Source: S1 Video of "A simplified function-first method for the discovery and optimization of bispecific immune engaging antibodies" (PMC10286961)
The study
The authors build a plasmid in which either binding arm of a bispecific T-cell engager (BiTE, a molecule meant to link T cells to target cells) can be exchanged, make BiTEs in HEK293T cells, and test the unpurified supernatants on co-cultures of T cells and target cells.

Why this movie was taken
It is one of a set comparing BiTEs with different tumour-binding and CD3-binding arms. Here the supernatant contains CD19-OKT3 (CD19-binding arm plus the OKT3 CD3-binding arm). About 10 000 polyclonally expanded primary human T cells (unlabelled) were plated with 2000 U87vIII human glioblastoma cells, listed in the paper as EGFRvIII+ and CD19-. Target cells carry a stable red fluorescent protein in the nucleus; T cells are visible only in phase contrast. Single panel, phase contrast and red overlaid, Incucyte live imaging, one image per hour. The printed clock runs from 0d 0h 0m to 2d 18h 0m. Scale bar 400 µm; field 0.94 x 0.64 mm.

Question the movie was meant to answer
What happens to the target cells and the T cells over time in the presence of this BiTE?

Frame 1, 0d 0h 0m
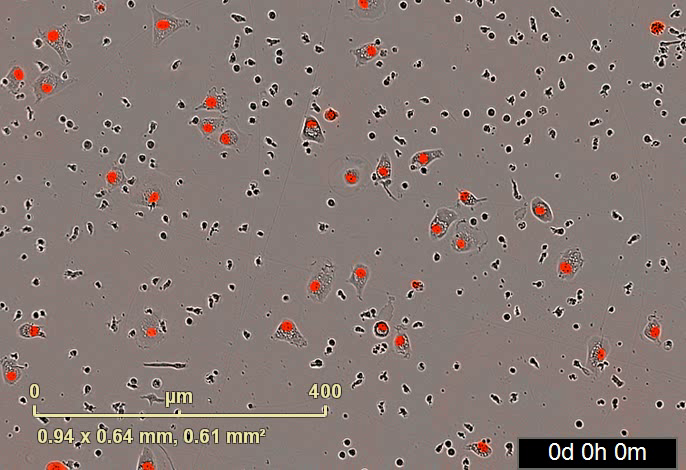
The system pairs U87vIII glioblastoma cells with about five times as many expanded primary human T cells, in medium carrying a BiTE meant to hold the two together. A BiTE normally binds an antigen on the target with one arm and CD3, the signalling part of the T-cell receptor complex, with the other. When many such bridges form, CD3 clusters and the T cell builds a cytolytic synapse, releasing perforin and granzymes without needing its receptor to recognise a peptide. Here the OKT3 arm can coat T cells, but the CD19 arm should find nothing on these CD19- tumour cells. The movie therefore tests whether killing and activation depend on antigen; if so, the tumour cells should survive and divide. Killing could still come from alloreactivity or from aggregated BiTE cross-linking CD3.

At the start the two populations are mixed but largely unengaged. Most of the roughly three dozen tumour cells have attached and spread, with intact nuclei marked by the red fluorescent protein; a few are rounded or shrunken, probably poorly attached or damaged before the recording began. The T cells lie singly or in twos and threes, some round and others elongated as if polarised for crawling. A few touch tumour cells, as chance would allow, and no large activation clusters have formed.

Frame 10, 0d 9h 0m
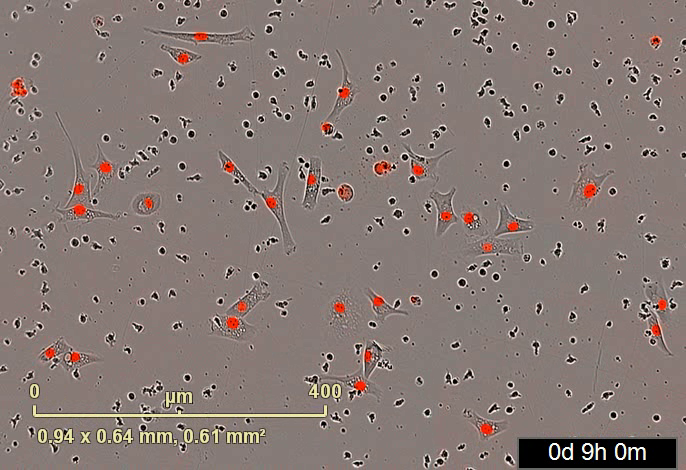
Most tumour cells are consolidating their adhesion and starting to crawl rather than being killed. Many that were compact or broadly spread have become spindle-shaped or sent out long processes, and they have shifted position with intact nuclei. This is typical of glioblastoma cells after plating and probably reflects new adhesions and actin-driven protrusion. Cells leaving and entering the field make a small fall in number hard to interpret, and there is no clear expansion yet.

A few cells do die. One elongated cell breaks into a blebbed body within about two hours. A neighbouring, very flat cell contracts by three hours, blebs by four, then swells as its nuclear fluorescence becomes diffuse, consistent with apoptosis followed by secondary necrosis. No cuff of T cells surrounds these cells, so plating damage or background toxicity is plausible, although hourly images could miss a brief lethal contact.

The T cells remain scattered singly and in small groups, without large activation clusters. That fits OKT3 binding without enough cross-linking to activate them, though early signalling would be invisible here.

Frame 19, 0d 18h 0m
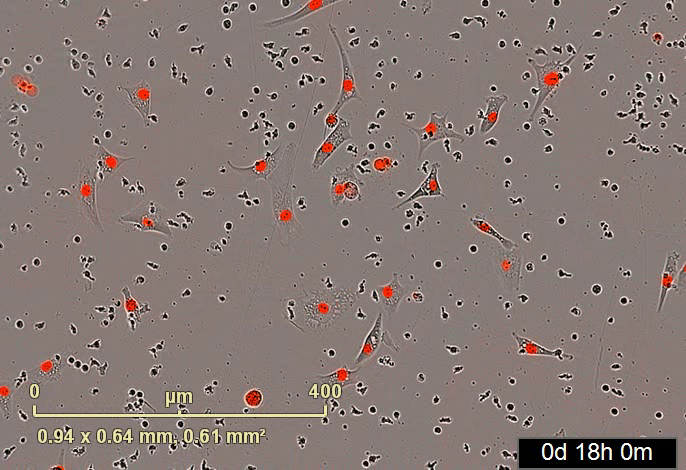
Most tumour cells are still alive and crawling, so nine more hours with T cells and BiTE have produced no general killing. One cell travelled roughly 200 µm, more than 20 µm per hour, and now overlaps a long-dead neighbour. That implies cycles of protrusion, adhesion and rear retraction. A formerly rounded, flat-rimmed cell has also spread and polarised. Dead bodies persist, but just under thirty cells still look viable, giving neither clear loss nor net growth.

One spread cell drew in its edges over several hours and is now a smooth sphere filled with nuclear reporter. Mitotic rounding with nuclear-envelope breakdown would explain this, but so would early death; two daughters or blebbing would decide. Another cell has contracted beside T cells, its fate equally open.

The T cells touch some tumour cells but form no large clusters or broad cuffs. This supports the idea that CD3 binding without CD19 gives too little cross-linking for strong activation.

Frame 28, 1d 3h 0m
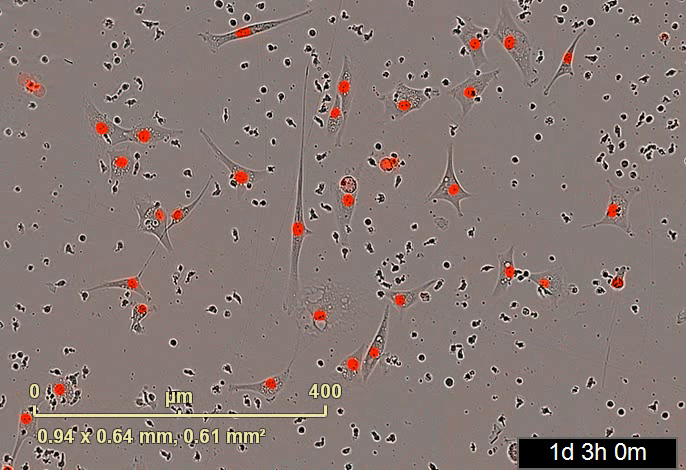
The tumour cells are now dividing, which answers the question about the smooth sphere. That cell was in mitosis, and within two hours two daughters with separate nuclei lay in its place and began spreading and crawling. The contracted cell beside T cells very probably divided too, since two nuclei replaced one. A third cell drew in its processes, rounded fully by 21 h, split by 22 h, and by 24 h its daughters were roughly 150 µm apart, still joined by a thin process. Rounding therefore cannot be read as killing here, so the newly rounded cell with a long retraction fibre remains undecided.

About thirty viable cells suggests that division slightly outpaces loss, although cells cross the field edges. Another cell stretches beyond 300 µm, so motility is intact.

T cells have gathered around one compact tumour cell, but its nucleus is intact. Elsewhere they stay dispersed, consistent with little productive CD3 cross-linking on CD19- targets.

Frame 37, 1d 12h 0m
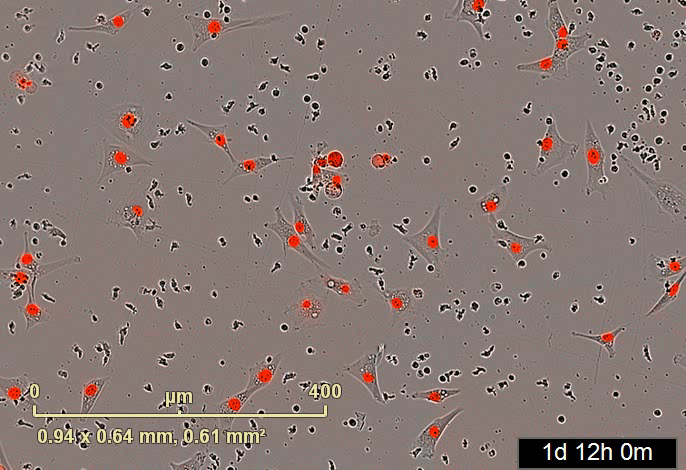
The tumour cells are proliferating faster than they are lost, so CD19-OKT3 and nearby T cells are not holding back the cell cycle. The cell stretched beyond 300 µm pulled in its long trailing process, then rounded and split between 32 and 33 h, showing how adhesions and cytoskeleton are dismantled for mitosis. A spindle cell with T cells against it had two nuclei by 32 h, and its daughters crawled apart. The undecided cell with a retraction fibre briefly respread, rounded again by 30 h, and was probably replaced by two spindle cells by 32 h. A large, flat, vacuolated cell also rounded at 35 h and has left two smaller vacuolated cells. Viable cells now number about thirty-five, although migration contributes.

The compact cell T cells had gathered around apparently crawled away intact. Near an old corpse, T cells sit among rounded bodies, but these are not clearly dying: a spindle cell beside the corpse split into two small, reporter-bright bodies at 35 h, and two small nuclei now lie there. A neighbouring reporter-filled sphere is probably mitotic too. Elsewhere T cells remain dispersed, without activation clusters.

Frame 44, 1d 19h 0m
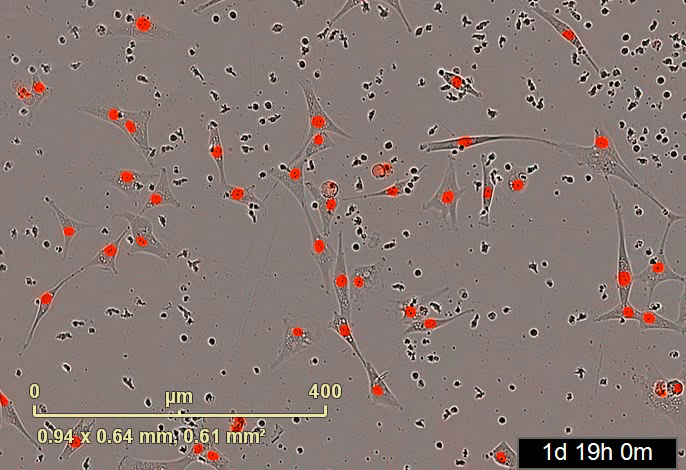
The tumour cells keep dividing, and viable cells now number just over forty, allowing for migration across the edges. The reporter-filled sphere beside the old corpse was mitotic: it became an irregular, lobed body by 37 h, and spindle cells with intact nuclei crawled out by 38 h. Another spread cell, in the upper left, rounded by 40 h, was splitting at 41 h and by 42 h had left two adjacent flat daughters, as expected of an unhindered cell cycle. Many cells now elongate and touch end to end, forming loose chains, probably through motility and contact guidance. A vacuolated dead body moves along with a live cell, stuck to it or perhaps being engulfed.

T cells stay dispersed, without large clusters. From 42 h several press in a loose cuff around one contracted cell, but its nucleus is intact. Contact still does not lead to general killing, consistent with missing CD19.

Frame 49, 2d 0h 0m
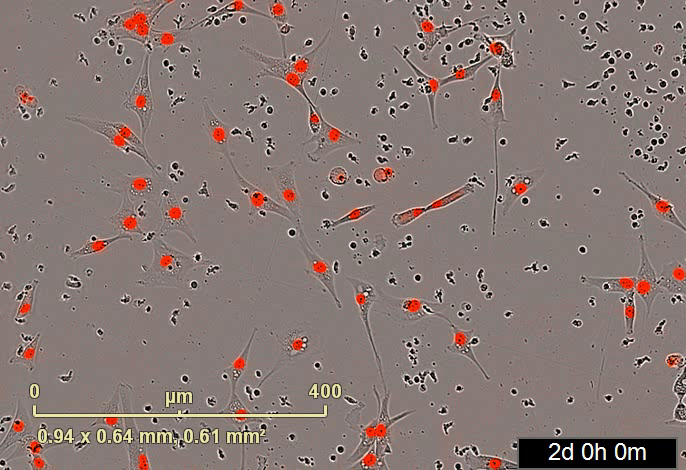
The tumour cells keep completing mitosis, even with T cells touching them. The contracted cell that several T cells were pressing on was preparing to divide: it became a reporter-filled sphere by 45 h, and by 47 h two spindle daughters with separate nuclei were leaving the site. A star-shaped cell near the centre was still spread at 46 h, round at 47 h and split at 48 h. Reporter still runs along both daughters' bodies, probably because it was released at nuclear-envelope breakdown and has not been fully reimported.

A flat, vesicle-rich cell near the lower right edge is dividing too: still spread at 47 h, it is now two rounded bodies joined by a narrow waist, as in late cytokinesis. It carries almost no nuclear reporter, so reporter counts would miss it and its daughters. About fifty reporter-bearing viable cells are present, though migration contributes. A vacuolated corpse stayed behind when the live cell beside it crawled off, so adhesion or chance contact fits better than engulfment there.

The T cells stay single or in small groups without activation clusters, consistent with CD3 binding that lacks CD19 to concentrate it.

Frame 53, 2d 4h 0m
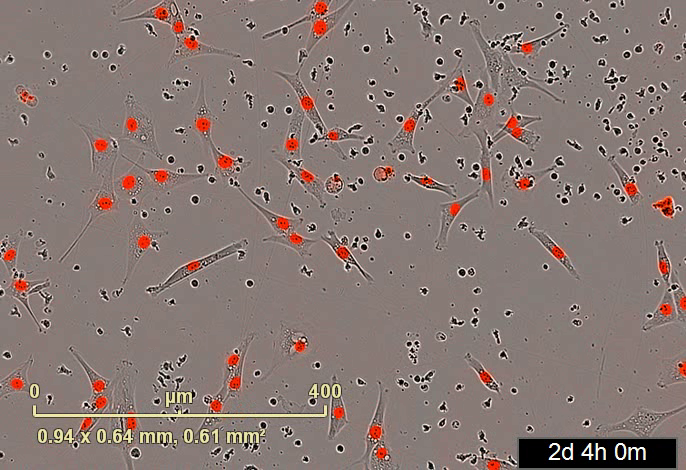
The tumour cells are finishing earlier divisions and starting new ones, so proliferation still runs alongside T-cell contact. The star-shaped cell's daughters stretched apart, still joined by a thin process at 49 and 50 h. Reporter that had filled their bodies is again largely confined to the nuclei, which supports my guess of post-mitotic reimport. Near the top right, a compact, bright cell with T cells against it was probably replaced by two adjacent daughters by 50 h. At the right edge a cell was a reporter-filled sphere at 51 h and an irregular, lobed body at 52 h; this could be death or blebbing cytokinesis.

The reporter-poor cell dividing near the lower right edge had left two spread cells by 49 h, and one now lies stretched inside the field. Another reporter-poor cell near the top right contracted at 47 to 48 h and is now two flat cells, probably also daughters. Reporter-bearing viable cells remain at about fifty, so reporter counts slightly understate the population.

T cells remain dispersed without large clusters, still consistent with little antigen-dependent CD3 cross-linking.

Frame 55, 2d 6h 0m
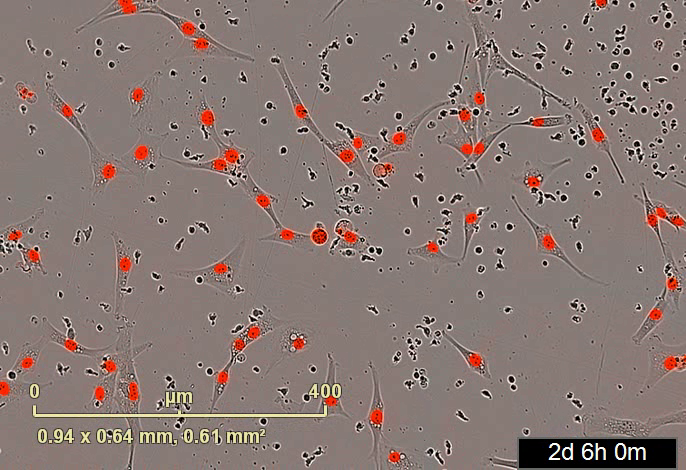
The tumour cells keep cycling, and the lobed body at the right edge now looks like a division rather than a death. It gave way to a spindle-shaped cell at 53 h, and by 54 h there are two closely spaced intact nuclei there, most likely daughters, which favours blebbing during cytokinesis. Near the centre a thick, contracted spindle cell has apparently rounded within the last hour into a reporter-filled sphere. Mitosis is the likely reading, given earlier spheres here, but daughters are needed to confirm it.

Contraction can also simply reverse: a long, narrow cell left of centre respread into a flat triangle within an hour, probably by rebuilding adhesions. One live cell crawled about 60 µm with a vacuolated corpse beside it, so it may be dragging the corpse along.

T cells have gathered loosely around that pair, but the live cell's nucleus is intact. Elsewhere they remain scattered, and about fifty viable tumour cells persist, so there is still no general killing.

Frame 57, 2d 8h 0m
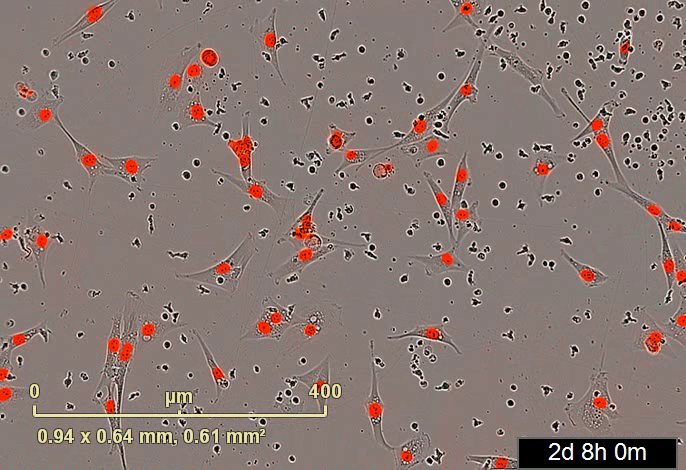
The tumour cells are going through a small burst of mitoses. The central sphere very probably divided: by 55 h it was an elongated, lobed body, and by 56 h it was respreading into a spindle with separate patches of reporter, although the adjacent corpse obscures the daughters. One cell of a touching pair left of centre rounded by 55 h and is now a forked, reporter-filled shape, probably daughters reattaching before the reporter has returned to their nuclei. A bright doublet above centre at 55 h also suggests division. Another sphere has just formed beside two spread cells at the upper left, so its outcome is open.

At the right edge, the daughters of the earlier lobed body still lie close together with intact nuclei, so that division holds up. Farther down the same edge, a different flat cell holds one irregular, patchy fluorescent body. Overlap with a corpse, or nuclear fragmentation, would explain that.

T cells remain scattered without activation clusters, and about fifty tumour cells still look viable, so contact still brings no general killing.

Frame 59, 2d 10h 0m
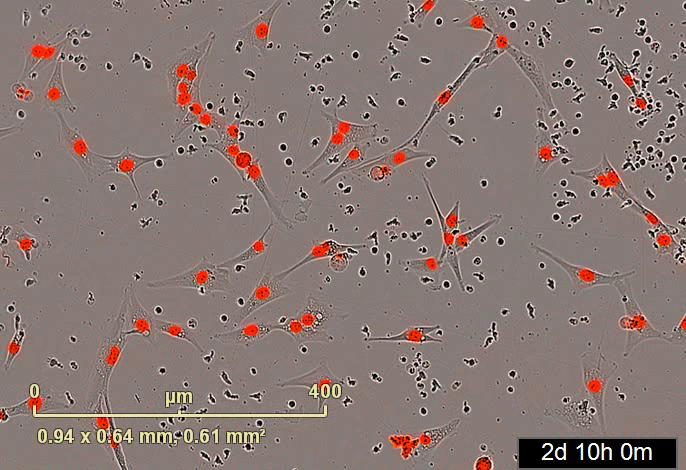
The burst of mitoses is paying off as separate daughters. The upper-left sphere had broken into crowded bright bodies by 57 h, and by 58 h six compact nuclei line up where four cells were, implying its division and probably one more. The forked cell resolved into separate nuclei, though a new sphere now sits among them. The central sphere's division is now better supported: two cells with intact nuclei lie nearly 90 µm apart, while the corpse stayed with one of them.

At the bottom, one cell has been round for two frames, probably in mitosis. A nearby spindle cell became a lobed, reporter-filled body within an hour, so cytokinetic blebbing and apoptosis both remain possible. At the right edge, an intact nucleus now lies beside a pale round body, favouring corpse overlap over nuclear fragmentation.

Roughly 55 to 60 tumour cells look viable. T cells remain scattered, some against intact cells, so there is still no sign of CD19-independent mass killing.

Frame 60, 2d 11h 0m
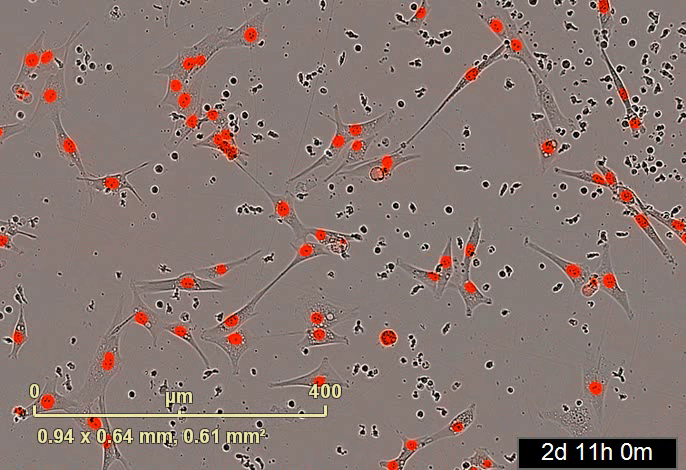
The tumour cells are still both entering and completing mitosis, and the doubtful bodies from the last hour mostly resolve as divisions. The lobed, reporter-filled body at the bottom has given way to two adjoining spindle cells with intact nuclei, so it was very probably blebbing in cytokinesis rather than dying. The sphere within the upper-left chain has become an irregular, lobed cluster, probably daughters separating, though crowding hides them. The round cell at the bottom edge has also become irregular and begun to respread, but I cannot confirm its daughters.

Right of the lower centre, a spindle cell has withdrawn its processes and become a reporter-filled sphere within the hour. No T-cell cuff surrounds it, so mitotic rounding is likely.

Near the right edge, the corpse lies between two live cells with clearly intact nuclei, confirming that overlap caused the patchy appearance.

Viable tumour cells remain at roughly 55 to 60. The T cells are still scattered, without large activation clusters, so there is still no general killing of these CD19- cells.

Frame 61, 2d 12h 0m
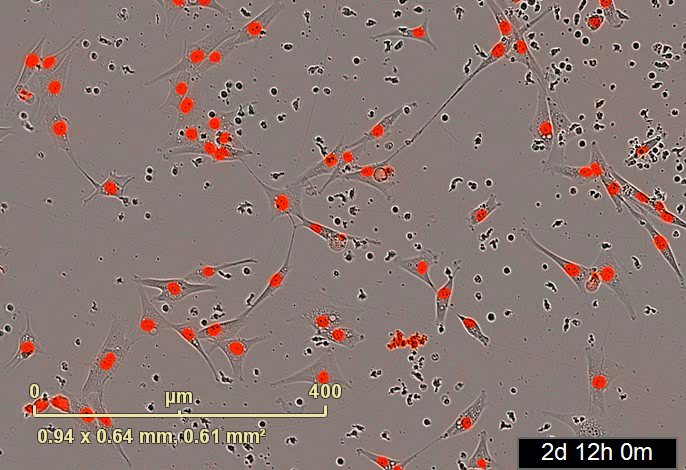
The tumour cells are resolving some mitoses and dispersing their progeny. In the upper-left chain, the lobed cluster has become flattened cells with separate compact nuclei, supporting completed division. The sphere right of the lower centre is now a two-part, densely blebbed mass still filled with reporter. Cytokinesis with cortical blebbing is plausible, since similar bodies here resolved as divisions, but this fragmentation is extensive enough that apoptosis is a real alternative. At the lower left, a spread cell has apparently given way to two compact, reporter-filled bodies, probably early daughters.

The four neighbours right of centre have separated, two apparently moving about 50 µm within the hour, so contact between them was transient and motility is intact.

Near the right side, T cells surround a contracted cell that probably came from the long pair above. It still holds reporter, but its fate is open. Most T cells remain scattered, and viable tumour cells now number roughly 60 to 65, so any killing is local, not general.

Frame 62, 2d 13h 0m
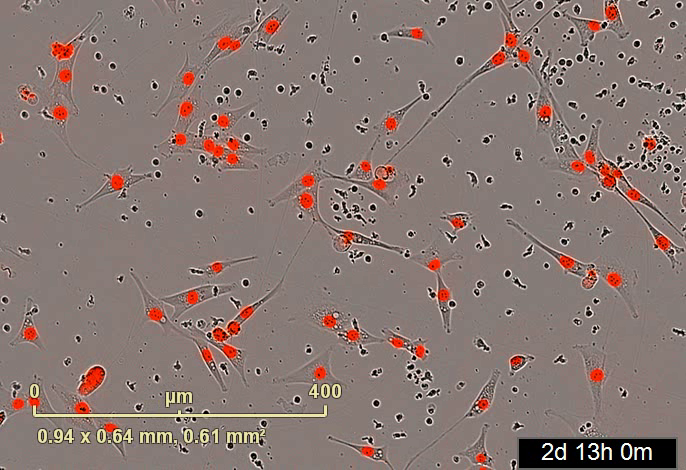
The tumour cells are still dividing quickly, and the densely blebbed mass right of the lower centre now looks like cytokinesis rather than apoptosis. In its place lie two adjoining, respreading cells with compact nuclei. Left of the lower centre, a spread cell has rounded and split within the hour, leaving two small reporter-filled spheres that are probably daughters whose nuclear envelopes have not yet recovered. Nearby, a very large flat cell with a two-lobed nucleus has contracted into a smooth, oval, reporter-filled body. Mitotic rounding is likely, and its size hints at extra DNA or two nuclei. The compact pair at the lower left has probably flattened into daughters.

The contracted cell on the right has become the best candidate for local killing: T cells crowd around it more densely, and its reporter is now a small, irregular patch. Death is plausible, but division is not excluded. Elsewhere T cells stay scattered, and about 60 tumour cells look viable, so CD19-independent killing is at most rare.

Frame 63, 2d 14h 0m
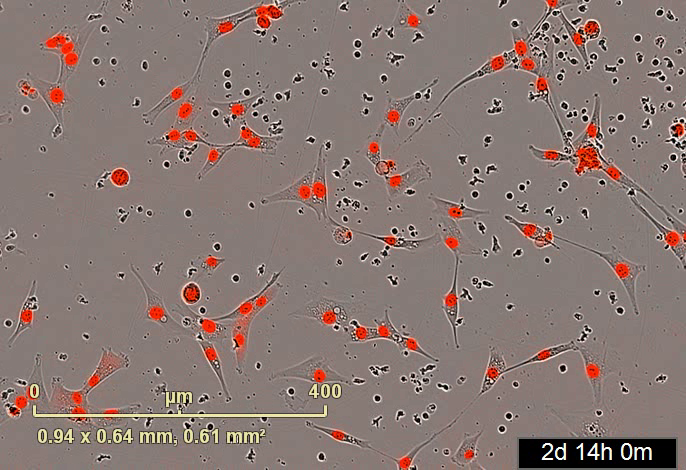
The tumour cells are turning over mitoses quickly, and last hour's rounded cells have mostly respread as daughters. The two small spheres left of the lower centre are now flat cells with compact nuclei and reporter still diffuse in their cytoplasm, which supports division with nuclear reimport under way. The large oval body has given way to respreading cells, also with cytoplasmic reporter, so it very probably divided.

New rounding continues: a star-shaped cell at the left and a spindle cell below it have become smooth, reporter-filled spheres, and another sphere has formed near the top right. A crowded group at the right now holds a densely blebbed, reporter-filled mass; earlier bodies like it resolved as cytokinesis, but apoptosis remains possible.

One live cell moved roughly 80 µm with its corpse still attached, strengthening the dragging idea. The killing candidate has apparently shifted to the right edge, compact and with fewer T cells around it, its fate unresolved. Other T cells remain scattered, with about 65 viable tumour cells.

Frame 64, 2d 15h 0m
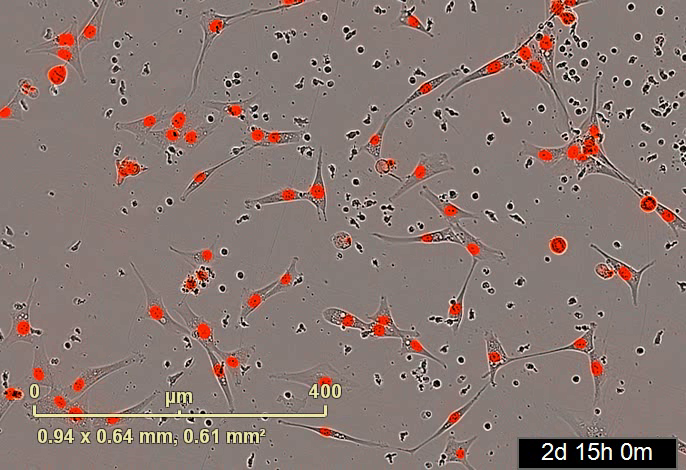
The tumour cells are finishing last hour's mitoses while more enter, but one division may be failing. The sphere left of the lower centre is now two separate, reporter-filled bodies covered in dense blebs. Two bodies of similar size imply that the cell began to split, but they are smaller and more finely fragmented than most daughters here, and small dark bodies, blebs or T cells, crowd against them; late cytokinesis with an unstable cortex and apoptosis during or just after mitosis are both possible. The former star-shaped cell has become an irregular body beginning to reattach. In the crowded group at the right, compact nuclei have replaced much of the blebbed mass, favouring division there, although overlap hides part of it. The recent daughters near the lower centre have lost their diffuse cytoplasmic reporter, fitting completed nuclear reimport.

New smooth spheres, probably mitotic, have formed at the upper left and at two sites on the right. One apparently replaced the spindle cell beside the travelling corpse. The corpse now lies about 90 µm away against the neighbour whose long process has retracted, so that process may have pulled it.

The killing candidate is no longer visible at the right edge, leaving its fate unknown. T cells remain scattered, without activation clusters, and tumour cells number about 65.

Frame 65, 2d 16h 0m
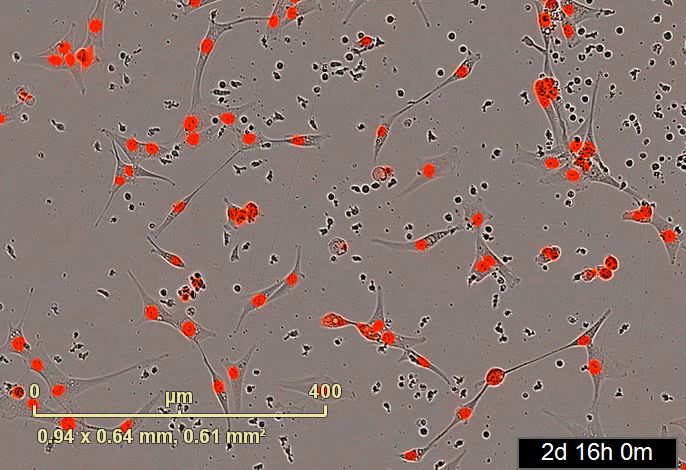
The tumour cells are still dividing, but one cell that began to split now looks more likely to have died. The two blebbed bodies left of the lower centre have not respread after another hour, when most earlier daughters had reattached; they have shrunk into clumps of round blebs, which favours death during or after mitosis.

Elsewhere division succeeds. The former star-shaped cell has very probably completed mitosis, because two stretched cells with compact nuclei now occupy its place. The spread cell carrying the corpse on the right has apparently rounded and split within the hour into two small reporter-filled spheres. The right-hand spheres are now irregular, as in cytokinesis or early reattachment, and a cell in the lower-right chain is rounding while still anchored by long processes.

A touching pair left of centre has gone, and a granular, two-lobed, reporter-filled mass lies nearby, possibly those cells contracted together. It has no T-cell cuff. T cells remain scattered, and about 65 tumour cells persist, so any death is still local.

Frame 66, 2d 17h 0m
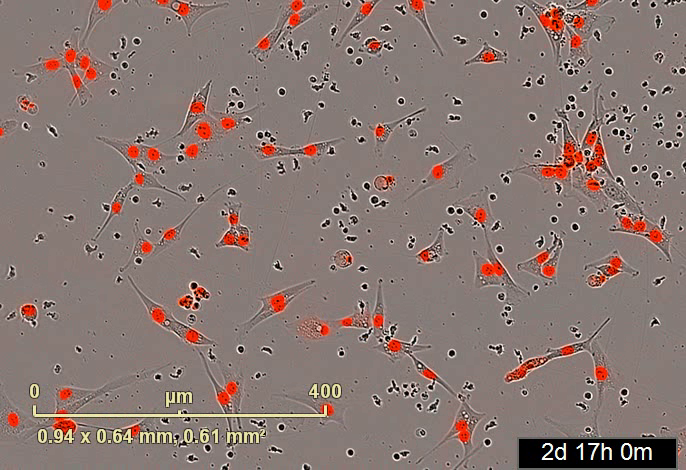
The tumour cells have completed more divisions, and the granular two-lobed mass left of centre was not dying. In its place are three small, respreading cells with compact nuclei, so probably one cell of the contracted pair divided beside the other, though a three-way division is possible. The two small spheres on the right have also respread as cells with separate nuclei beside their corpse. Near the lower centre, two reporter-filled cells joined by a thin bridge have flattened and regained bright nuclei while reporter lingers in the cytoplasm, as expected during nuclear reimport.

The lower-right anchored sphere is now an elongated, reporter-filled body, probably in cytokinesis or reattaching, and a spindle cell at the left has apparently rounded.

The two blebbed bodies left of the lower centre are still fragmented two hours after they appeared, which strengthens the case for death over delayed cytokinesis. A few T cells touch them, but cause is unproven. T cells elsewhere remain scattered, so widespread antigen-independent killing is still absent.

